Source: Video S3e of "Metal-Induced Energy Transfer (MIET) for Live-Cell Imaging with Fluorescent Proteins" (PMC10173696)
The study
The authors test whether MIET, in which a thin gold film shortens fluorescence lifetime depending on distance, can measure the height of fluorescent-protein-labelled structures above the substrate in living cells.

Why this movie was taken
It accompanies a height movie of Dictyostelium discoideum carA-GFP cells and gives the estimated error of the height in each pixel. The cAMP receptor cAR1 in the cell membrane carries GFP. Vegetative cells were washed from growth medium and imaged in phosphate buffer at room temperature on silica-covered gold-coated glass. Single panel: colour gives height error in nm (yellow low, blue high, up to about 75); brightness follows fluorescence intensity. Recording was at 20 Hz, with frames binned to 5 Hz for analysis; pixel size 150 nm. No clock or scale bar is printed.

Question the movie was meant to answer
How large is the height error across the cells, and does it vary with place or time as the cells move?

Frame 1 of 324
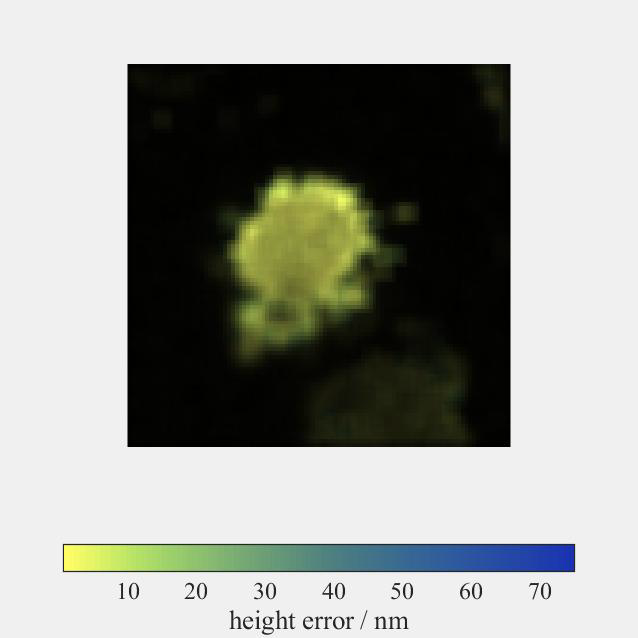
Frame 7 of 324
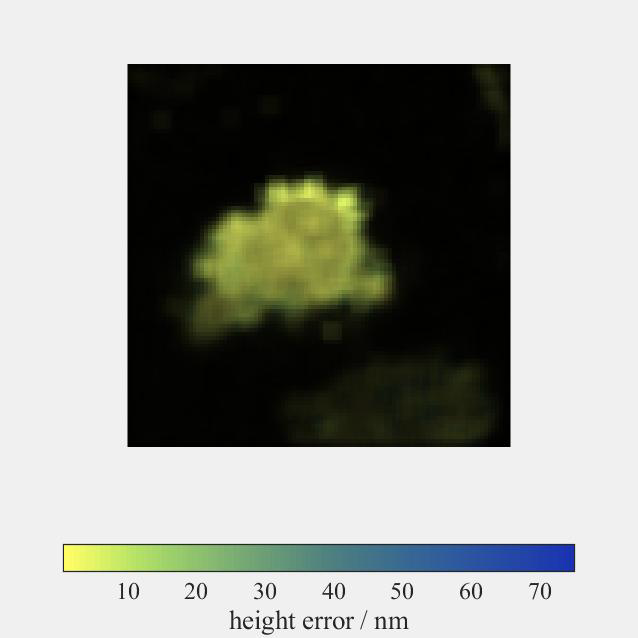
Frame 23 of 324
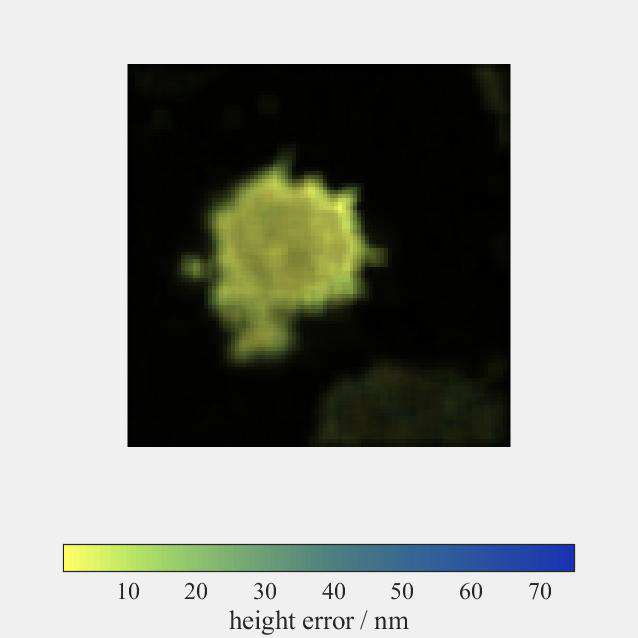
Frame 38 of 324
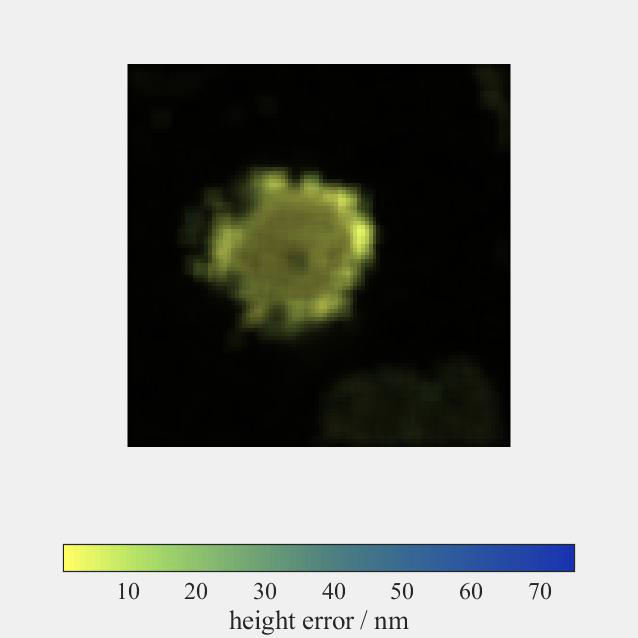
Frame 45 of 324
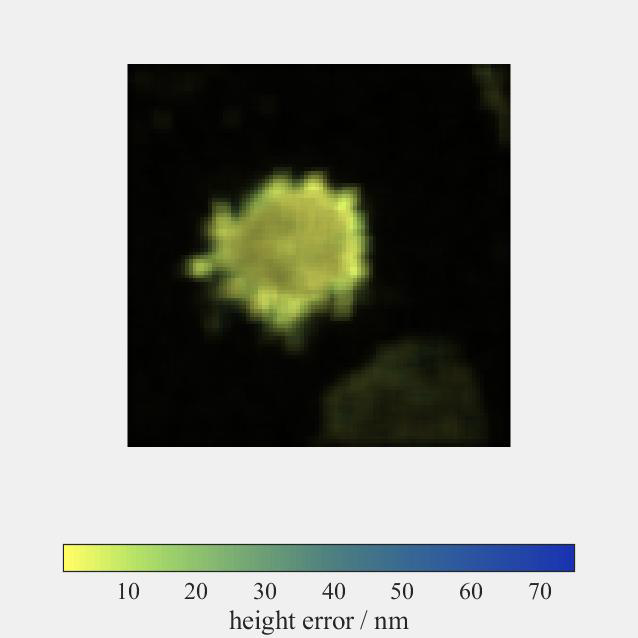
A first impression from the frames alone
Knobs recur at the same substrate positions across many rounds of protrusion and retraction. Seen: in the sampled frames 1, 10, 45, 47, 65, 74, 82, 84, 93 and 102 the far margin carries two bright knobs at nearly unchanged positions while the other flanks are remodelled. The pair is lost when this margin swells (frames 111-115). A knob is again found close to the right-hand site in frames 194, 196, 231, 232, 250, 273 and 305, after the margin has moved out and back. The notes dropped the idea of this margin as an anchor because it can protrude, but did not consider discrete sites being reused. Known: Dictyostelium adheres through small discrete actin-rich contacts rather than integrin plaques. Inference: the knobs may be tips over long-lived or reused contacts, or the gold/silica may have a local sticky or raised feature that pins the membrane. A pixel-grid or compression-block effect must be excluded because the knobs are only a few pixels wide.

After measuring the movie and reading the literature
Two amoeba edge knobs stay nearly in place
In one amoeba, two small knobs on one side stay at nearly the same places while the rest of its edge comes and goes, which fits long-lasting gripping points but does not prove them.

An amoeba held by discrete contacts should show edge features fixed to the glass while the rest of the edge remodels. The first reader saw a pair of knobs on the side away from the neighbour and proposed that the sites are reused. What cannot be tested here should come first: no contact marker was imaged, and the one available test of reuse gave no clear support.

Two long-lived knobs are real in this one cell. One of the pair lies within 6 pixels of one point in 262 of 324 frames and a shoulder knob in 226; random rotation of blocks of frames never gave any site more than 176. Tracks begun near these knobs last at least 200 frames with little scatter in 10 of 10 starts, against 1 of 71 starts elsewhere on the margin; the starts repeat two knobs. The far margin keeps its shape correlation while left and bottom margins lose it. Drift is absent, and grid effects are weak, though 3 of 14 tests pass the 5% limit.

The description needs correcting. The left knob of the pair is unstable, and in frame 1 the right one is not detected. During four bulges the right knob often moves outward. Measured from each knob's own position before a bulge, it is found there afterwards in 4 of 8 cases, against 17 of 45 for other margin blobs. Reuse is therefore not shown. Persistence is.

A membrane tip over a long-lived attachment is the most likely cause, but only inferred. Against it, the knobs are about 52 nm high, like the rest of the rim and 9 nm above the interior, and the two knobs' small movements correlate at about 0.44, as a stable stretch of cell edge would give. For it, they scatter half as much relative to the glass as to the cell centroid, although the centroid is moved mainly by protrusions elsewhere. A sticky patch without fluorescence is possible; a luminous one is unlikely.

The developed cell has stable blobs too, but beside edges that barely move, so it is a weak repeat. The frame interval is unprinted, and published scale bars disagree with the stated pixel size.

Figures 2, 3 and S8 show single times or 1.5 s and no margin tracking. Stationary Dictyostelium foci are already reviewed in PMC9197732. This is a small, single-cell membrane view of known behaviour.

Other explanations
1) Stable folds or cortex on a quiet side of the cell, about 30%. For: knob height equals rim height; M and R displacements correlate 0.43/0.45 and M's radial scatter exceeds its tangential scatter (4.5 against 2.8 px; R 3.0 against 3.1). Against: scatter is half as large in the lab frame, though the centroid is moved mainly by opposite protrusions, so this cannot exclude it. 2) Local sticky or raised spot in gold/silica, about 12%. For: lab-fixed. Against: no bright speck is left when the edge withdraws at 317-324 (37-42 at M's tip, neighbours 38-59); a dark spot is untested. 3) Pixel or compression grid, about 5%. n=1759 blobs away from the sites: R 0.004-0.054; 3 of 14 tests exceed the 0.041 limit (7.66 px y, 11.5 px y, 32 px x), all weak; 8-px codec edges are present. 4) Chance of dense margin blobs, about 3% for M and R; plausible for L. 5) Reuse of vacated sites: not shown; exact-return test 4/8 against 17/45.

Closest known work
Nearest opened: PMC9197732 (passages), a review listing ventral foci stationary relative to the substratum, long-lived stationary PaxB foci, actin dots lasting 15-20 s, attachments at filopod tips, and knobby eupodia. Same: small fixed sites in the same organism. Left as new: only that two knobs at one cell's rim, seen through a membrane label, stay put while other margins remodel. PMC12505270 (opened, passages): lifetimes of PaxB puncta with and without VinB; no margin shape. Abstract only: PMC4167701, filopodial adhesions maturing under lamellipodial cycles in rat fibroblasts, integrin-based; PMC7465517, memory of pseudopod place and time, not contacts.

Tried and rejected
Repeated frames: none (minimum frame difference 1.4). Stage drift: none. Low height at knobs as evidence of contact: not found. Site reuse by exact return: no clear excess. Luminous debris: not supported. In a check the M-R comparison was invalid because both tracks started on R (M is absent in frame 1); rerun from frame 61 in a check. A check returned no output; rerun as a check. Frame interval: the 99th percentile edge step is 0.93 um on the 15-um scale, 4.6 um/s at 5 Hz, fast for pseudopods; longer intervals or segmentation jumps unresolved. My first version claimed that M returns to its place after bulges; this is narrowed.

